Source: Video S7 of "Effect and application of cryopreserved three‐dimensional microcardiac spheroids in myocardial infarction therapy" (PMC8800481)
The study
The authors make cardiomyocytes (heart muscle cells) from human pluripotent stem cells, both embryonic (hESC) and induced (hiPSC). They test the surface protein CD71 (transferrin receptor 1) as a marker for selecting these cells, and study small cell aggregates for storage and for transplantation into rat hearts after infarction.

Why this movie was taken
The text cites Videos S5 to S7 together, as part of the characterisation of CD71-positive hESC- and hiPSC-derived cardiomyocytes. The caption gives only the number, so the exact line, culture age and selection step are not certain. The movie appears to be a camera recording of a computer monitor showing a live, greyscale transmitted-light microscope view of a culture; no fluorescent marker is evident. The microscope software and desktop surround the image, and the whole screen can shift with the camera. No clock or scale bar is visible in the frames supplied; frame interval and scale are not given.

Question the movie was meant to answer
Do the cells in this culture show any movement of their own, and if so where, how often, and how well coordinated across the field?

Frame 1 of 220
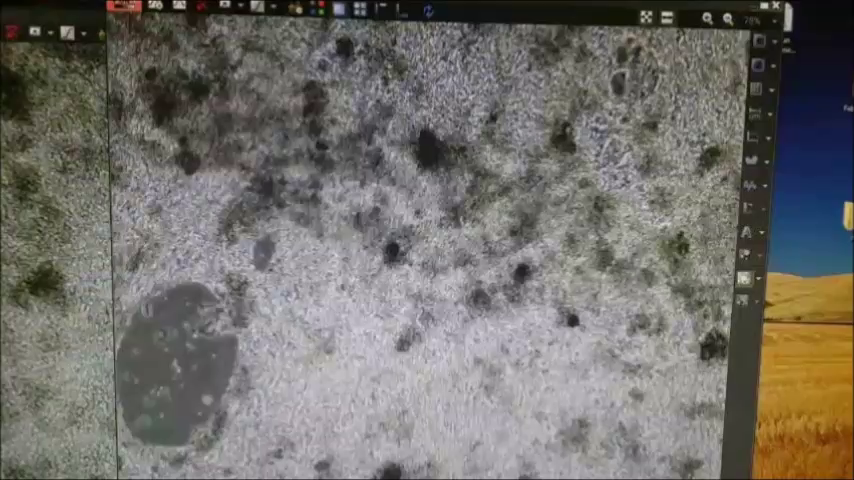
The culture is a dense, nearly continuous sheet of cells, presumably the human stem-cell-derived cardiomyocytes of this study, though shape alone cannot separate them from non-cardiac cells. Crowded cells give the sheet its granular texture in transmitted light, and the dark patches are probably thicker mounds of piled-up cells or clumps of dead ones. The sheet is interrupted by a large, smooth, apparently cell-free gap with a rounded margin, holding small round bodies that may be loose cells or debris, and by a much smaller gap nearby. Tension in the sheet may have opened or rounded these gaps, but incomplete attachment would also explain them.

In other work, such immature cardiomyocytes fire without a nerve or external pacemaker: membrane currents and calcium cycling depolarise the cell, calcium entry triggers further release from the sarcoplasmic reticulum, and calcium on troponin lets myosin pull on actin. Gap junctions pass the excitation on, while adherens junctions and desmosomes transmit the force.

The movie tests whether this culture beats, and whether as one sheet or as separate patches. A single frame cannot show contraction or relaxation. The gap margin and dark clumps are natural markers: true beating should displace them relative to one another, whereas camera movement shifts everything together.

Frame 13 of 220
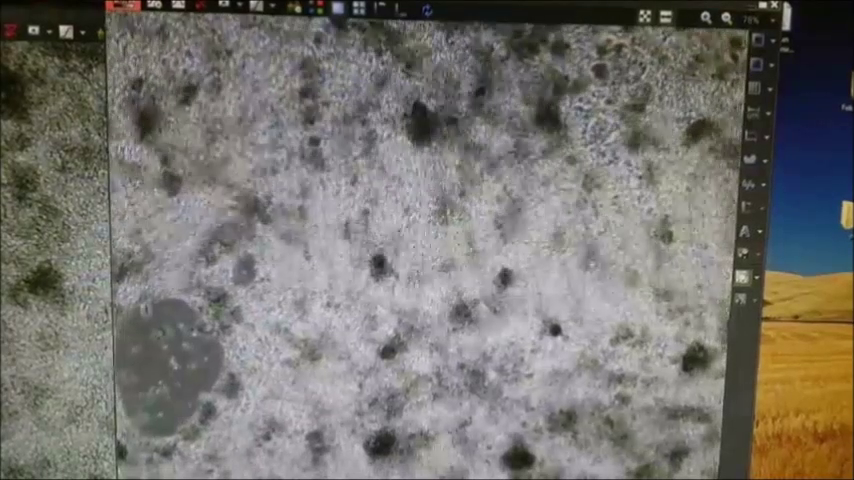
The sheet contracts, but not as one unit: a band of contraction passes from its upper part into the middle and lower parts. The monitor edges barely move, while dark clumps carried by the cells shift by different amounts and in different directions, which neither camera shake nor a moving stage would produce. At first the tissue above the large gap and around the middle row is darkened, probably because it is bunched. That darkening clears within about ten frames as new dark patches appear nearer the lower margin. There the middle clumps move down and the lower ones up, so the cells between them shorten by about a fifth. The large gap narrows early and then shortens by about 15%, as attached sheet pulls on its rim.

The tissue above the middle row lengthens from early on, by 20–30%, and its clumps travel up. Its cells are probably relaxing while contracting neighbours stretch them. Fast, opposed movement of this kind fits actomyosin contraction in cardiomyocytes. The delay between regions suggests excitation spreading slowly through weak coupling, although stretch or a second pacemaker could also set it. The middle has not clearly relaxed yet, so neither rate nor rhythm can be judged.

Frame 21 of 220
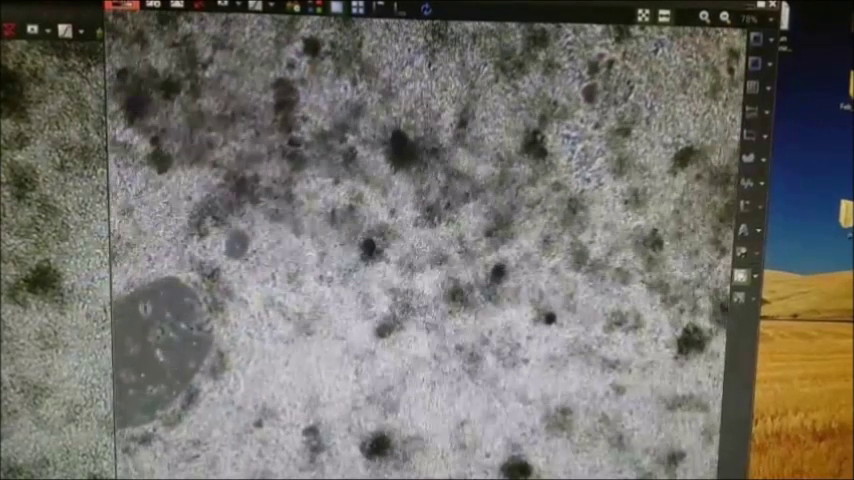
The middle of the sheet now relaxes while a second contraction starts in the upper tissue, so the culture's regions work out of phase. The middle clumps first travel back up, away from the lower row, which hardly moves; the cells between these rows lengthen again. This fits cardiomyocytes letting go as the sarcoplasmic reticulum and sodium-calcium exchange clear calcium from the cytosol, though pull from above could contribute.

Darkening appears first around the large upper clumps and toward the flank opposite the large gap, then reaches the tissue above the gap and the middle row. The upper clumps stay nearly in place at first, then move down, closing their distance to the middle row by about a fifth to a quarter. Some of this must be recoil from the earlier stretch, but the spreading darkening points to active shortening that packs and thickens the tissue. The large gap lengthens slightly as its upper rim is drawn upward, while the small gap elongates and then shortens.

The upper tissue was also bunched before the lower sheet contracted in the first cycle, favouring linked regions with a delay. The middle clumps finally start back down, perhaps carrying this contraction on; near-identical frames make timing coarse.

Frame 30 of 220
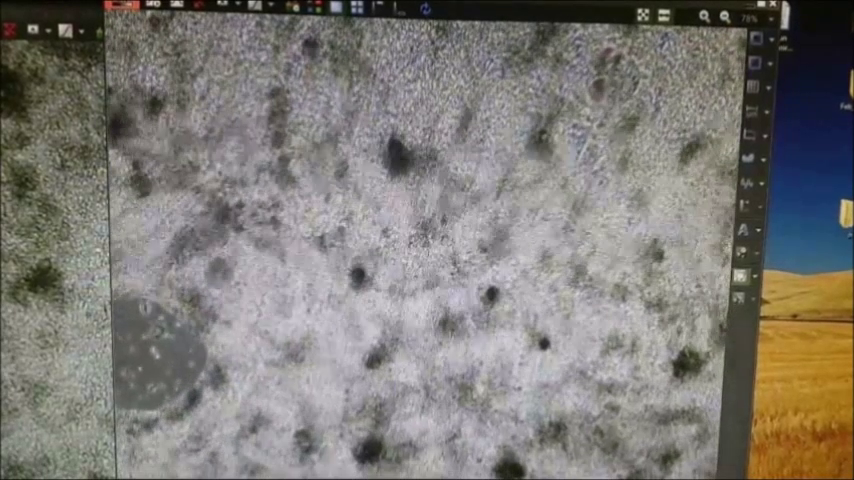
The middle-to-lower sheet contracts again, confirming the second contraction suspected earlier, so this culture beats repeatedly. After near stillness, the middle clumps move quickly toward the lower row and then slow. The lower clumps barely shift along that axis, so the cells between the rows shorten by roughly 12%. New dark patches develop there, consistent with the sheet thickening as cardiomyocytes' actomyosin pulls it together.

The tissue above lengthens by nearly a fifth and brightens, reversing its earlier darkening. Its cells are probably relaxing while the contracting neighbours stretch them. The clumps above the large gap are drawn down and sideways, whereas those on the opposite flank edge slightly up, so the strain is uneven. The gap becomes shorter and rounder as its upper and lower rims approach, probably because the upward pull has eased.

Recurrence of the same alternation favours linked regions with a delay, but independent pacemakers remain possible. Two contractions cannot establish a regular rhythm.

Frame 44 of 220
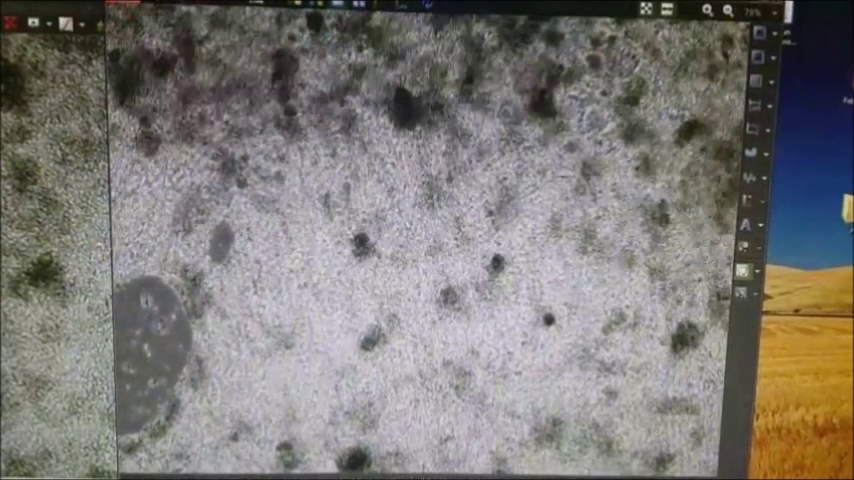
The middle-to-lower sheet relaxes from its second contraction, then tissue near the upper margin contracts. After a brief hold, the lower clumps move down, the middle clumps drift up, and the cells between them lengthen by about a quarter. The contraction-linked dark patches fade, as expected if falling cytosolic calcium frees the cardiomyocytes' actomyosin and the sheet thins.

Following a second pause, or repeated frames, the upper and middle clumps move further up, well beyond the small shift of the monitor. The uppermost clumps crowd together and darken late, while tissue between them and the middle row stretches by roughly 10%. Stretch below and shortening above suggest that the upper margin is actively pulling. The large gap lengthens by over a third and narrows, and the small gap becomes a slim ellipse, showing that force crosses the sheet.

This repeats the late upward pull of the first cycle, supporting a consistent delay between regions, though not proving electrical conduction between them.

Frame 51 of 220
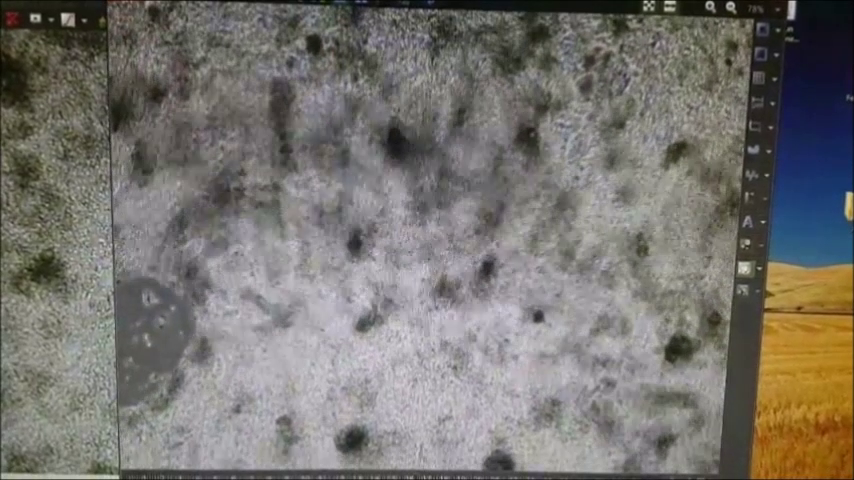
A band of contraction appears to sweep down through the sheet, from the upper margin toward the middle. The upper-margin tissue lets go first: its clumps spread apart by about 15%. The larger clumps just below move down in two steps separated by near-identical frames. The tissue between them and the almost stationary middle row shortens by about a quarter and darkens as it bunches up. Recoil from the last stretch must contribute, but this much darkening makes active cardiomyocyte shortening likely.

Only at the end do the middle clumps edge down as the lower ones rise, shortening the tissue between by nearly a tenth, while the large gap's lower rim jumps upward. This is probably the start of the lower sheet's third contraction.

The two earlier cycles showed the same order, with the upper tissue bunched before the lower sheet contracted. A slow wave through weakly coupled cells fits this, though stretch-triggered firing or separate pacemakers remain possible.

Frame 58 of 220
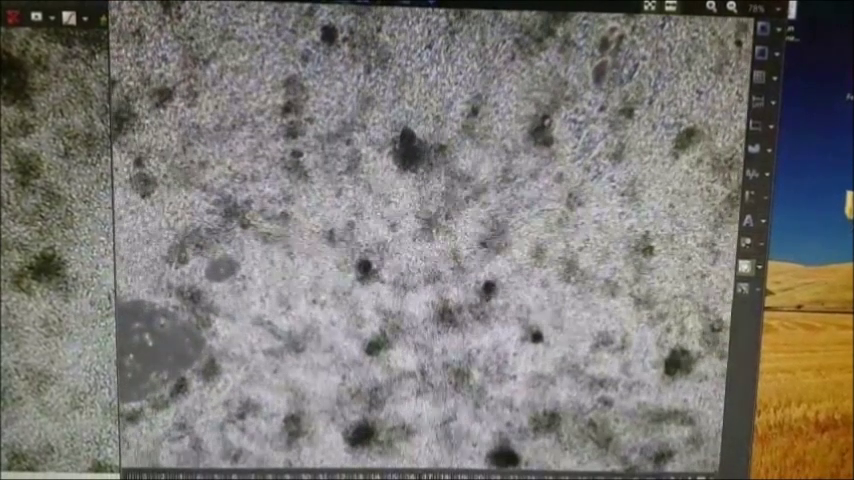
The middle-to-lower sheet makes its third contraction, confirming the start seen earlier. The upper tissue is still bunched as the middle clumps set off; they then move down in steps while the lower clumps rise slightly. The cells between the rows shorten by 15–25%, and patchy darkening spreads through them, as expected if the cardiomyocytes' actomyosin thickens the sheet.

The tissue above clears and lengthens by nearly a fifth, so its cells have probably relaxed and are being stretched. The large gap shortens by about a quarter and widens, and the small gap, lost in the bunched tissue, reopens as an ellipse. Clumps on the flank away from the large gap rise again, repeating the second cycle's uneven strain.

Upper before lower fits the slow wave, but mechanical triggering remains possible. Contraction starts are under about 20 frames apart, then roughly 30, hinting at an irregular rhythm, though repeated frames make this tentative.

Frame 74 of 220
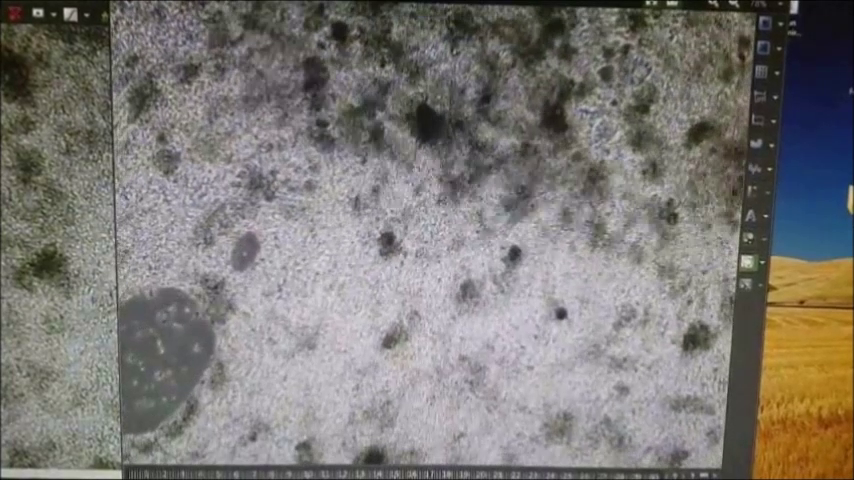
The middle-to-lower sheet relaxes from its third contraction, and the next contraction starts in the upper tissue, away from the large gap, and spreads down. The lower clumps sink first, while the dark patches of contraction fade. By the end, the cells between middle and lower rows are nearly 30% longer, consistent with calcium leaving the cytosol and actomyosin letting go.

The upper clumps are meanwhile drawn up, stretching tissue above the middle row by up to about a sixth, until a brief near-standstill. The upper tissue then darkens and bunches abruptly, at the centre and on the flank opposite the large gap, while the corner above the gap is still clear. Darkening next reaches below the large upper clumps, which swing down as the middle row rises, undoing that stretch. The large gap lengthens by about 40%, and the small gap becomes a tilted ellipse, so the pull crosses the sheet.

This advancing front is the best evidence yet for a slow wave, probably conducted through weak gap-junction coupling, although stretch could also trigger each region. The upper tissue last contracted roughly 25–30 frames earlier, making the rhythm look more regular than I suggested.

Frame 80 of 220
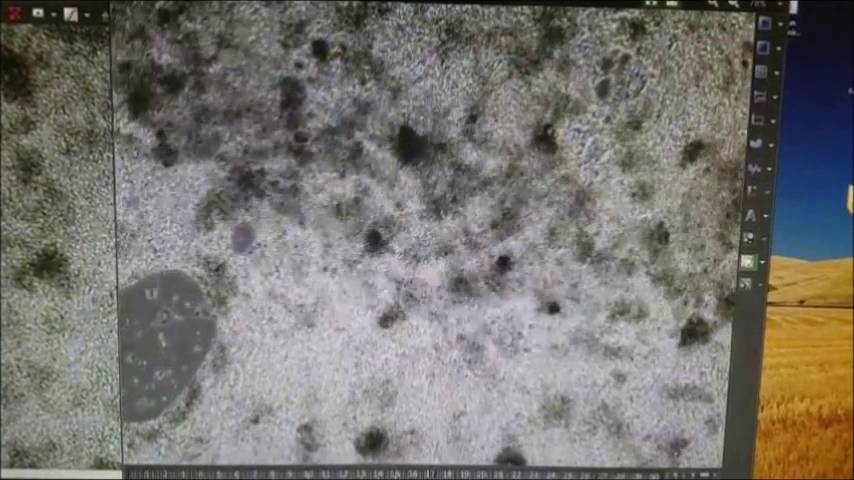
The contraction front moves down from the upper tissue into the middle row, and the fourth contraction begins in the cells just below it. The large upper clumps keep swinging down, while the row below barely moves, so the tissue between them shortens by about a fifth and the dark bunching spreads. The movement comes in two steps separated by near-identical frames.

The bunching also crosses the sheet, reaching the tissue above the large gap after the opposite flank. The upper centre is drawn sideways toward it, and the darkening becomes strongest there; the cardiomyocytes there are probably now shortening hardest. Darkening has also reached the middle row, and the cells just beneath it shorten by about a fifth. The lower clumps rise, but the cells between them and that shortened strip keep their length or stretch slightly, so they seem hauled up passively rather than contracting yet. The large gap shifts up with little change in length, and the small gap becomes rounder and fainter in the thickening tissue.

This repeats the upper-to-lower order, favouring a slow wave, but the pull ahead of the front means stretch could still help trigger the next region.

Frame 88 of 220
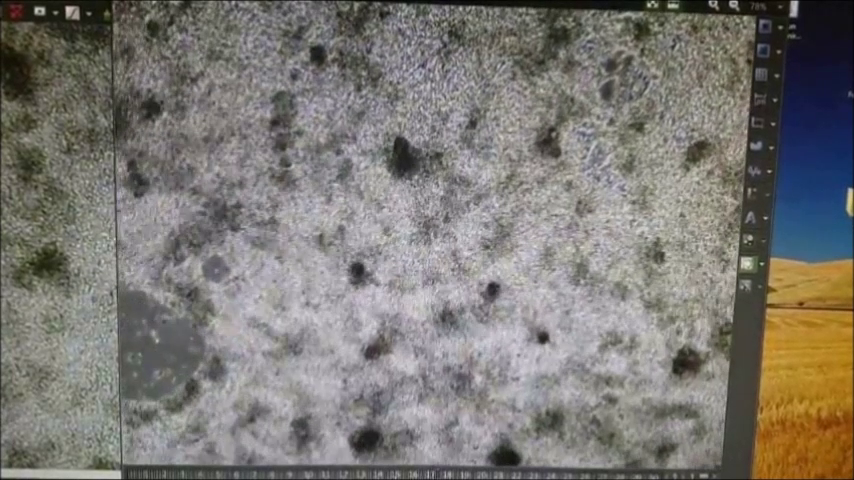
The lower sheet now makes its fourth contraction, while the upper tissue lets go behind the front. The lower clumps jump up as the middle row moves down, so the cells between shorten by roughly 15–25% and darken in patches; actomyosin is probably bunching them actively rather than their being hauled along, as before. Later both rows sink together with little further shortening, suggesting a pull from beyond the lower margin as the front travels on.

The tissue above the middle row lengthens by about a fifth and clears, its centre before the part above the large gap, consistent with calcium removal ending contraction at different times. Clumps there swing down and outward, and the large gap shortens by about a quarter, mostly late. The low clump on the opposite flank moves down, as it did during the second and third contractions, so this part of the strain pattern recurs from beat to beat.

This contraction starts about 30 frames after the third, matching the previous interval and suggesting a steadier rhythm.

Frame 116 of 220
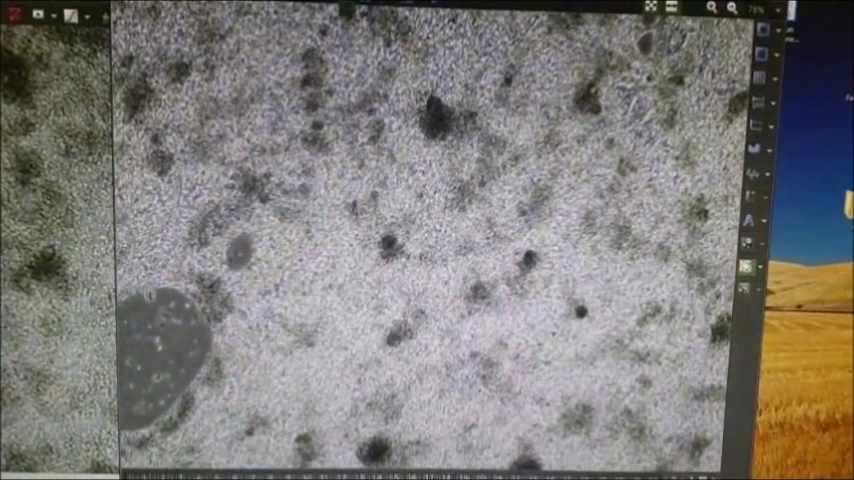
The middle-to-lower sheet relaxes from its fourth contraction and is then drawn slowly upward, with no new contraction front visible. The lower clumps sink first while the middle row stays nearly still, and the dark contraction patches fade. This fits calcium leaving the cytosol and actomyosin letting go, with some pull from beyond the lower margin.

The upper clumps then rise steadily, followed by the middle row; both also move toward the flank opposite the large gap, and the lower clumps finally edge up. The tissue below the middle row ends over a fifth longer, that above it about an eighth longer. Both regions lengthen, so the pull probably comes from cardiomyocytes shortening beyond the field, with elastic recoil contributing. The large gap lengthens by about 30%, and the small one becomes elliptical.

The upper tissue has not bunched abruptly again, more than 40 frames after its last onset, so the near-30-frame rhythm I suggested was not steady, unless repeated frames distort the timing.

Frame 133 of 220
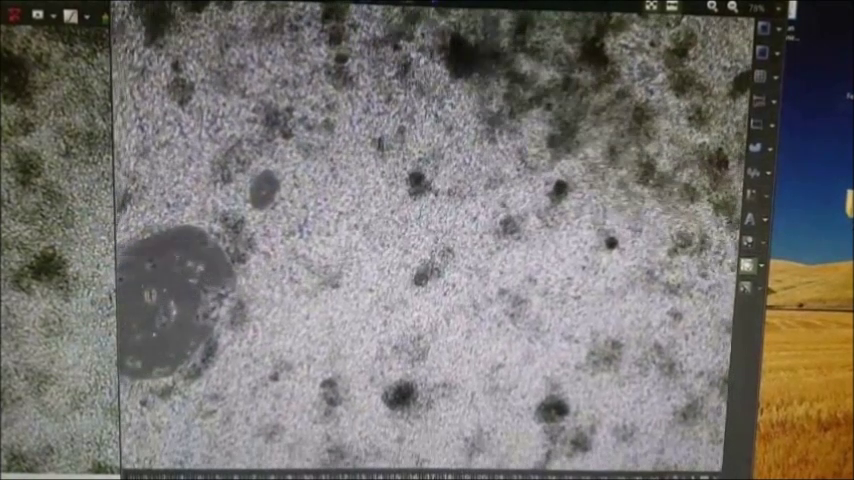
A fifth contraction enters the upper tissue on the flank opposite the large gap, after a long, steady haul on the rest of the sheet. For most of the interval, upper, middle and lower clumps rise together. Stage movement alone could produce that, but the lower row lags slightly and the large gap lengthens by about a tenth, so the tissue is being strained. The middle and lower cells do not bunch, so they are probably pulled passively by cardiomyocytes contracting beyond the field.

The upper flank then darkens rapidly, and the dark zone spreads inward toward the middle row. Clumps bordering it draw about 15–20% closer, consistent with actomyosin thickening the tissue as calcium rises.

The pull precedes visible bunching, so a conducted wave and stretch-triggered firing both remain possible. The fourth contraction also bunched the upper centre and this flank before the tissue above the large gap, so the two waves may share an origin near or beyond this side. The upper region restarts nearly 60 frames after its last onset, about twice the earlier interval, suggesting a pause or a dropped beat.

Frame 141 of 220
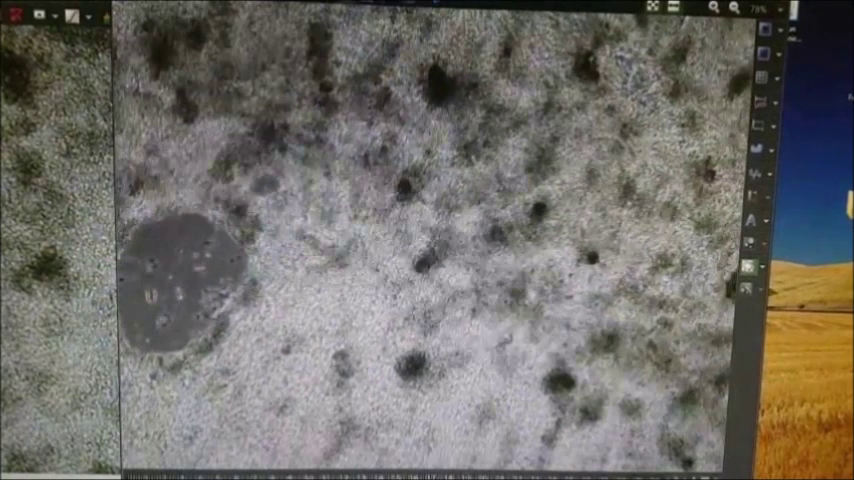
The fifth contraction sweeps out of the flank opposite the large gap and crosses most of the sheet as a slanted front. Darkening first runs along the upper margin and down toward the middle row; the tissue above the large gap then bunches, and finally the front passes the middle clumps and nears the lower margin on its original flank. Cells below the large gap remain bright, so they have probably not fired yet.

Middle and lower clumps first rise together, as though hauled passively. The middle row then reverses while the lower row keeps rising, and the cells between shorten by roughly 17–22%, most where darkening has arrived. The large gap loses about a tenth of its length and widens, while the small one fades in thickening tissue.

A continuous front favours excitation conducted through gap junctions over unrelated pacemakers, although stretch ahead of it could still assist. As in the fourth contraction, the front travels from flank to flank as well as from upper to lower, but here its slanted edge is clearer.

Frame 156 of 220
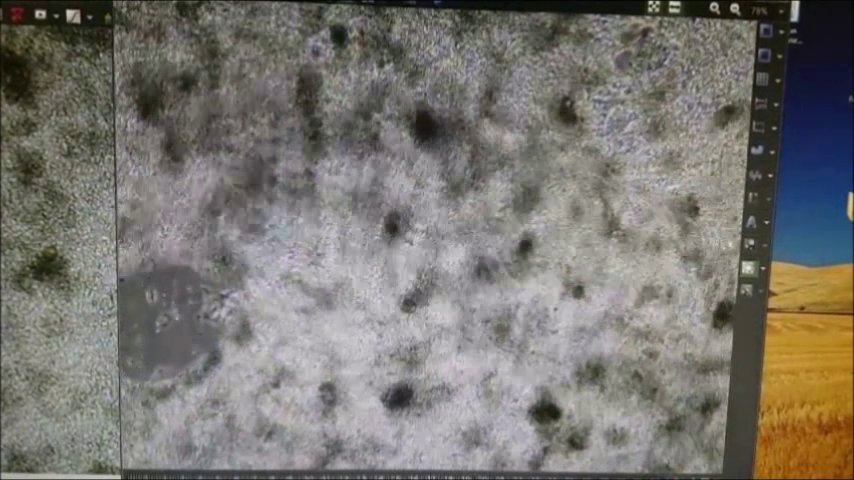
The fifth contraction finishes crossing the sheet, and a sixth starts in the upper tissue before the fifth has fully cleared there. As the middle clumps descend against an almost stationary lower row, the cells between them shorten by up to about 15%. Dark patches then appear below the large gap, which loses over a quarter of its length. Behind the front, tissue above the middle row near the gap lengthens by about a tenth and the small gap clears, a brief, partial relaxation.

From about frame 148, darkening strengthens again on the upper flank opposite the large gap and around the large upper clumps, then above the gap. The upper clumps descend and the tissue between them and the middle row shortens by about 15%, so cardiomyocytes are contracting, not merely recoiling. The lower row meanwhile sinks away from the middle row as the lower sheet relaxes. By the end, cells between these rows on the opposite flank shorten again by about a tenth, although the last frame is blurred.

This onset comes less than 20 frames after the fifth, so the upper cells have already recovered excitability. The same starting flank suggests a source nearby or beyond it.

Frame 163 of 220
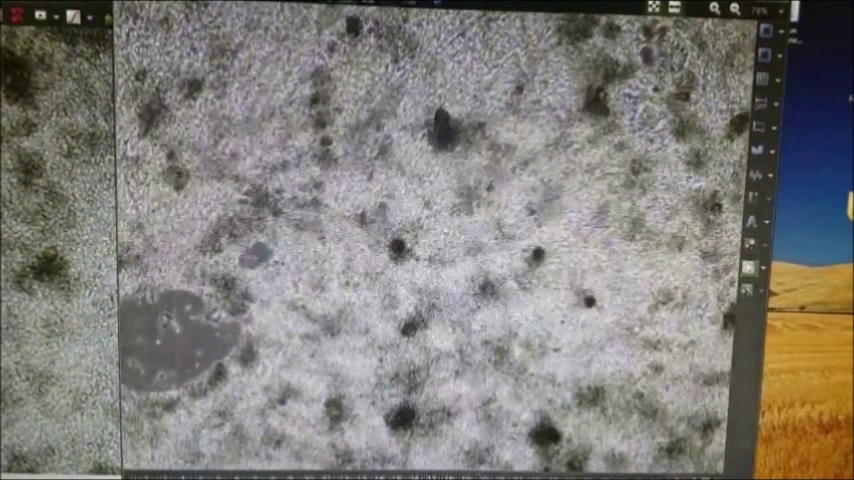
The sixth contraction passes into the lower sheet while the upper tissue lets go of its bunching. The cells between the middle and lower rows are shortest around frame 160, about a tenth shorter than when they had last relaxed, and dark patches gather around the lower clumps, on the flank opposite the large gap first and nearer the centre later. The middle and lower clumps then sink together while the monitor stays still. Relaxation has begun on the opposite flank, where the cells lengthen by up to about a tenth, but the cells nearer the large gap remain short.

The dark zone above the large gap persists at first, then clears. The cells between the upper and middle clumps lengthen by about 15–25%, and the upper clumps spread apart, shifting back toward the flank opposite the gap. The small gap reappears as an ellipse. This fits calcium removal freeing the cardiomyocytes' actomyosin, with elastic recoil helping. The large gap shortens by over a tenth as its upper rim descends.

The beat therefore travels downward like the earlier ones. It follows the fifth lower contraction by only about 15 frames, the shortest gap between beats so far.

